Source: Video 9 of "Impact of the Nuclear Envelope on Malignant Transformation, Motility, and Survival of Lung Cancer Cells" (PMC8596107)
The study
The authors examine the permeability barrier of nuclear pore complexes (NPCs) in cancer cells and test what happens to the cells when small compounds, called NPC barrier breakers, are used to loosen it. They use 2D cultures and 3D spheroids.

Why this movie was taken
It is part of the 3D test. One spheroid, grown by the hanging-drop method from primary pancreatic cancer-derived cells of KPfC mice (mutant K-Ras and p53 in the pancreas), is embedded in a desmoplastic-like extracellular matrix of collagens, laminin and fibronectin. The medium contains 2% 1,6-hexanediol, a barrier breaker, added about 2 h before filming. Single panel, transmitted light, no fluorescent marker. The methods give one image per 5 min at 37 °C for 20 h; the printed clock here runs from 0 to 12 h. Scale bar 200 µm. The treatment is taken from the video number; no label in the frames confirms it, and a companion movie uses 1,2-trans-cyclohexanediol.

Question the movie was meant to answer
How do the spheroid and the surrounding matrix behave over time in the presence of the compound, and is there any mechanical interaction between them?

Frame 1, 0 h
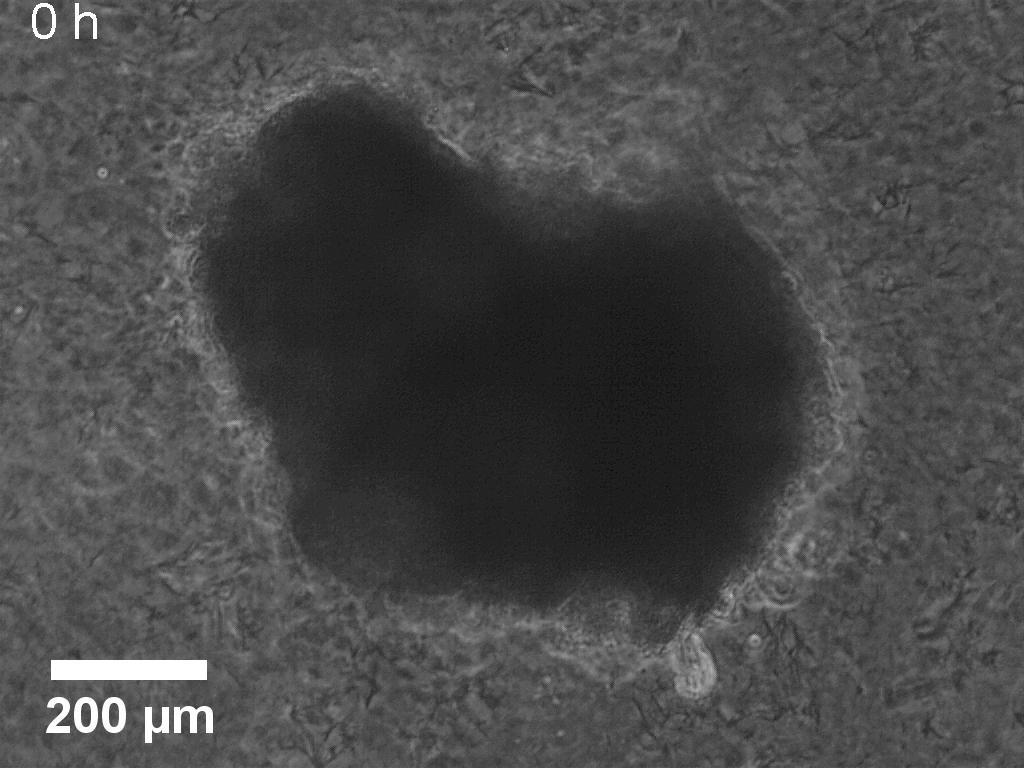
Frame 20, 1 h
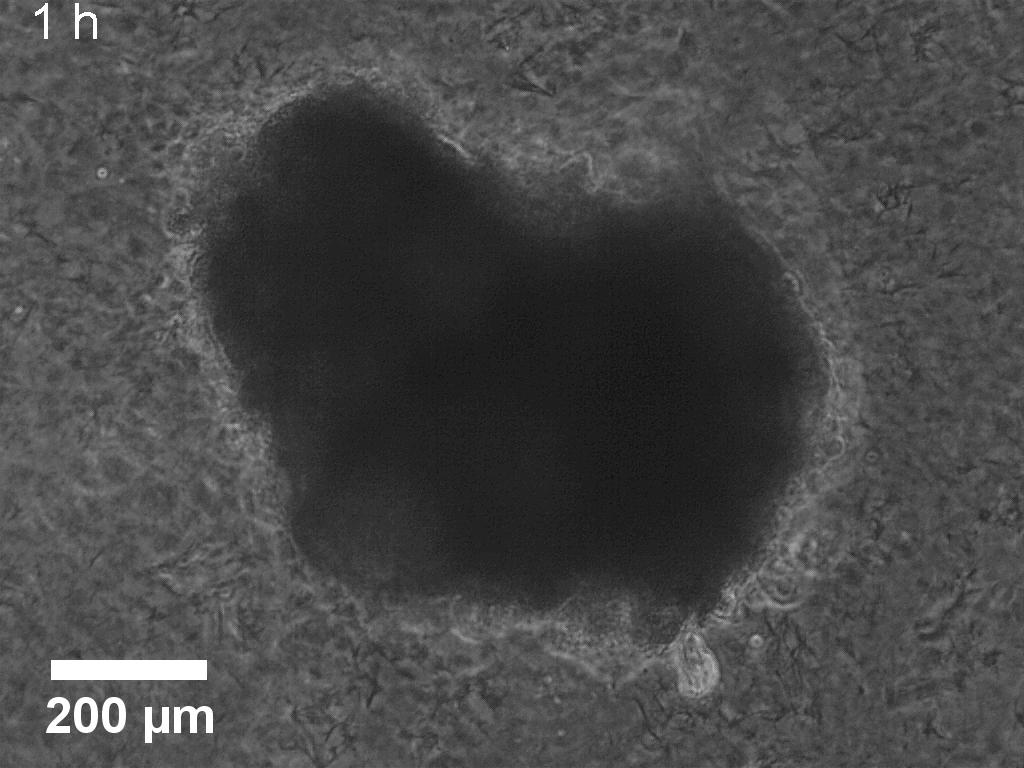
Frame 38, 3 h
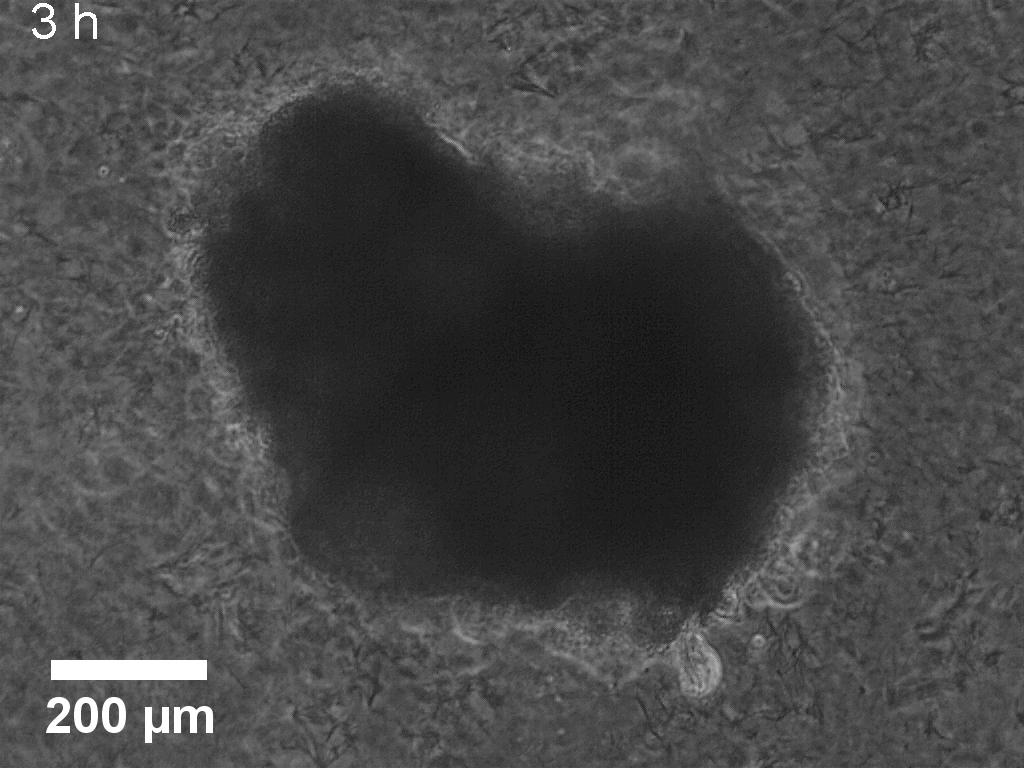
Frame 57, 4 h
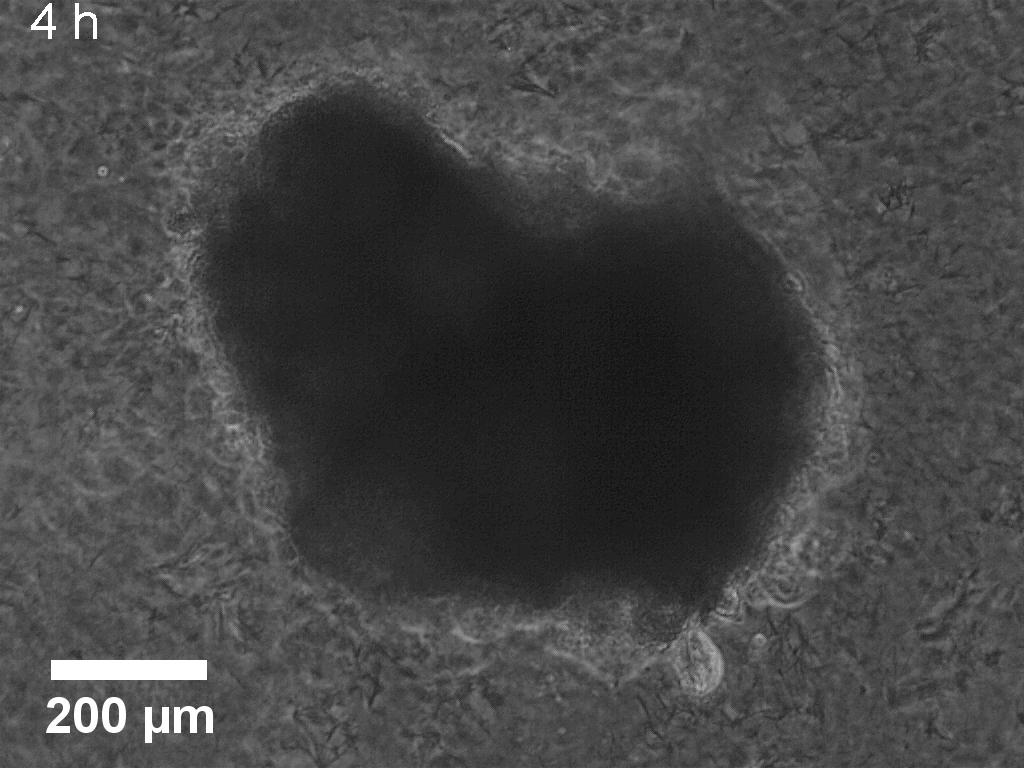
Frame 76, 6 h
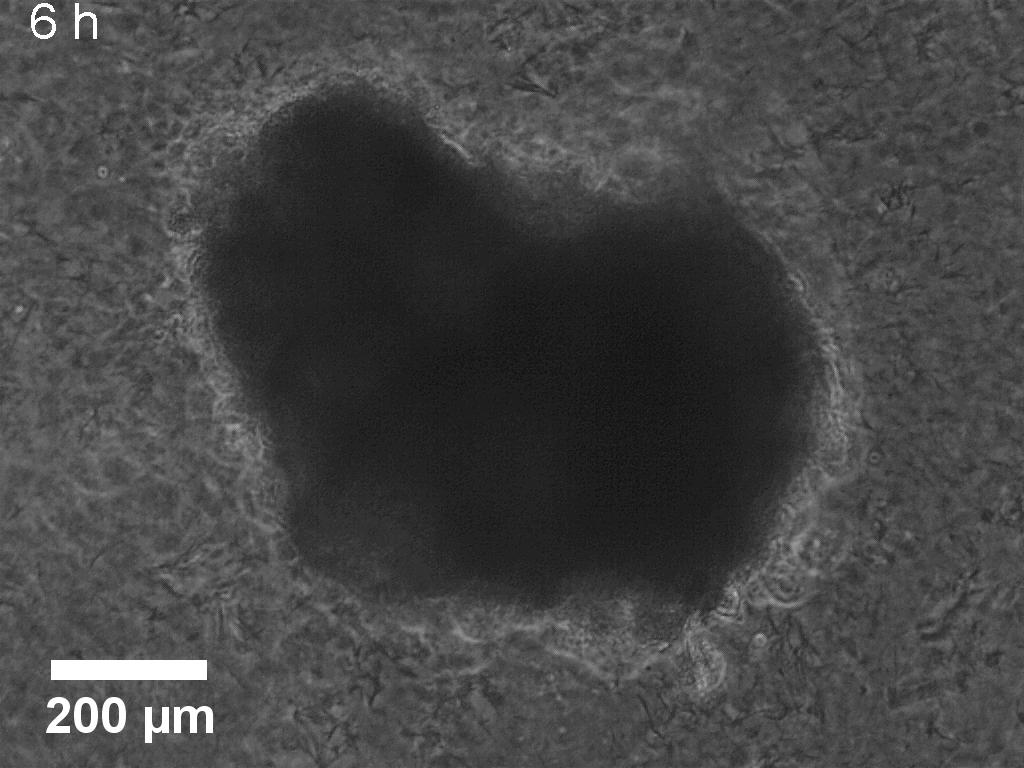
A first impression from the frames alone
Lobe about 80 µm long smooths into a taut teardrop over hours, then loses its contents within about 10 min. The frames show an uneven, internally striped lobe becoming a smooth teardrop. It is intact at frame 69, and by frame 73 its edge and dense contents are largely gone, while the neighbouring round body and fibres stay sharp. Slow rounding followed by abrupt loss suggests a closed, pressurised compartment that ruptured, much larger than an ordinary micrometre-scale bleb. It could be a fused giant bleb, a fluid-filled cyst with a cell lining, or a swollen cell cluster undergoing lysis. The background predicts only a passive spheroid and does not mention discrete delayed rupture nearly 8 h into presumed exposure.

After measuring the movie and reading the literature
Lobe on drug-treated tumour ball suddenly fades
One bright lobe about 90 µm long on a hexanediol-treated tumour spheroid slowly rounds up for six hours and then loses much of its brightness for good within about ten minutes, probably because a membrane gave way, though no membrane marker was used to test this.

First, what was not tested: there is no membrane or death marker, no z-stack and no comparable untreated spheroid, so rupture, pressure and drug cause are inferred from one lobe in one movie.

The event itself is real. A bright lobe hangs from the lower flank of a pancreatic cancer spheroid in 2% 1,6-hexanediol. Over almost six hours it goes from a lumpy 91 x 56 µm body to a nearly circular 73 x 67 µm one. Its projected area does not rise (3,940 to 3,770 µm2), which speaks against plain inflation. Between frames 71 and 73 it fades: 70% of the loss falls in one 5-min frame and 95% in two, over the whole lobe. The largest comparable change in the rest of the searched field is 3.2 grey levels against 16.1. Gel and neighbouring body stay equally sharp and move at most 0.35 px. The loss is permanent, but streaks, granules and a faint rim remain to the end, so "loses its contents" is too strong.

A sudden lasting loss of phase brightness with a residue left in place usually means a leaky membrane (established knowledge). In the paper's 2D movie with the same compound, 21 of 33 lung cancer cells show such a step, against 1 of 34, a tracking error, in the hexanetriol control. Twelve cells did not pass, and bright-cell counts fall in the control too, with many cells spreading, so brightness alone proves nothing; the residues with balloon outlines are the better sign. In the 1,2-trans-cyclohexanediol spheroid one smaller body brightens and then fades, but over about ten frames. The untreated spheroid contracts and defocuses.

The authors measured ATP at 0.20 of control in such spheroids. A review, the nearest known work I opened, puts necrosis at 80-85% depletion or more, with blebs that swell and burst. Lytic death is thus the best reading, about 65%. What is left as new is scale: a body several cell diameters wide fades as one, while separate 2D cells do so spread over about 95 min. That leans towards one compartment (about 40%), but those cells are another line and do not touch. A cluster dying together, a cyst, or a tilt out of focus remains open.

The text and figures read mention no such event; their low necrosis count was taken after 1 h. The lobe is one example of a known kind of death. Next test: propidium iodide and membrane dye over 12 h, with z-stacks, raised osmolarity and untreated spheroids.

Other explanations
1. Near-synchronous lysis of a cluster of touching cells (about 25%): size is several cell diameters and the residue is granular, for; 10-min synchrony against a 95-min spread in separate 2D cells, weakly against.
2. Fluid-filled cyst with a cell lining bursting (about 12%): teardrop with bright rim, for; lobe is bright throughout with no collapse of the outline seen, against.
3. Intact lobe tipping or sliding out of focus (about 12%): no z-stack, and abrupt shape rearrangements of peripheral bodies occur in Video 8 (19 to 20, 83 to 84), for; streaks stay registered (r 0.71-0.84 in the interior), neighbours stay sharp and the loss is permanent, against.
4. Splice, exposure or display artefact (<2%): whole-frame difference is normal at 71-73 and the loss is local.
5. Death unrelated to the drug: cannot be excluded, as no comparable untreated spheroid exists. This rival concerns cause and overlaps with the others.

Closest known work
Nearest opened: PMC3513597 (review): ATP depletion, cytoskeleton loss, swelling, blebs that rupture. Same sequence; differs in being single cells and other insults. Left as new: one instance of an abrupt fade of a body several cell diameters wide on a hexanediol-treated spheroid. PMC8596107 (source, opened): same movie, reports ATP loss and failed traction, not this event. PMC8369800 (opened): 5-10% 1,6-HD cuts viability of mouse ES cells within minutes, 1.5% for 30 min does not induce apoptosis; cites loss of membrane integrity as a side effect; no hours-long imaging. Abstracts only: PMC10411564 (1,6-HD cuts fission yeast survival), PMC7948595 (1,6-HD impairs kinases and phosphatases), PMC12139798, PMC12779560, PMC10987646 (blebbing, ballooning, membrane rupture in general). The searches found no spheroid lobe rupture under hexanediol; they cover titles and abstracts only.

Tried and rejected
Threshold segmentation merged the lobe with the spheroid border and used a wrong scale; areas discarded, brightness kept. Focus, drift and whole-frame change as causes: rejected. A swelling on the right flank (frames 108-142) shows no clean rupture. First 2D step detector (27 of 33) had tracking errors; replaced by a stricter one with a montage check (21 of 33). Video 5 frames 62-122 copy frames 1-61 (r >0.9999), so only the first 61 were used. The single-compartment claim was lowered from 50% to 40% and lysis from 70% to 65% on re-check.

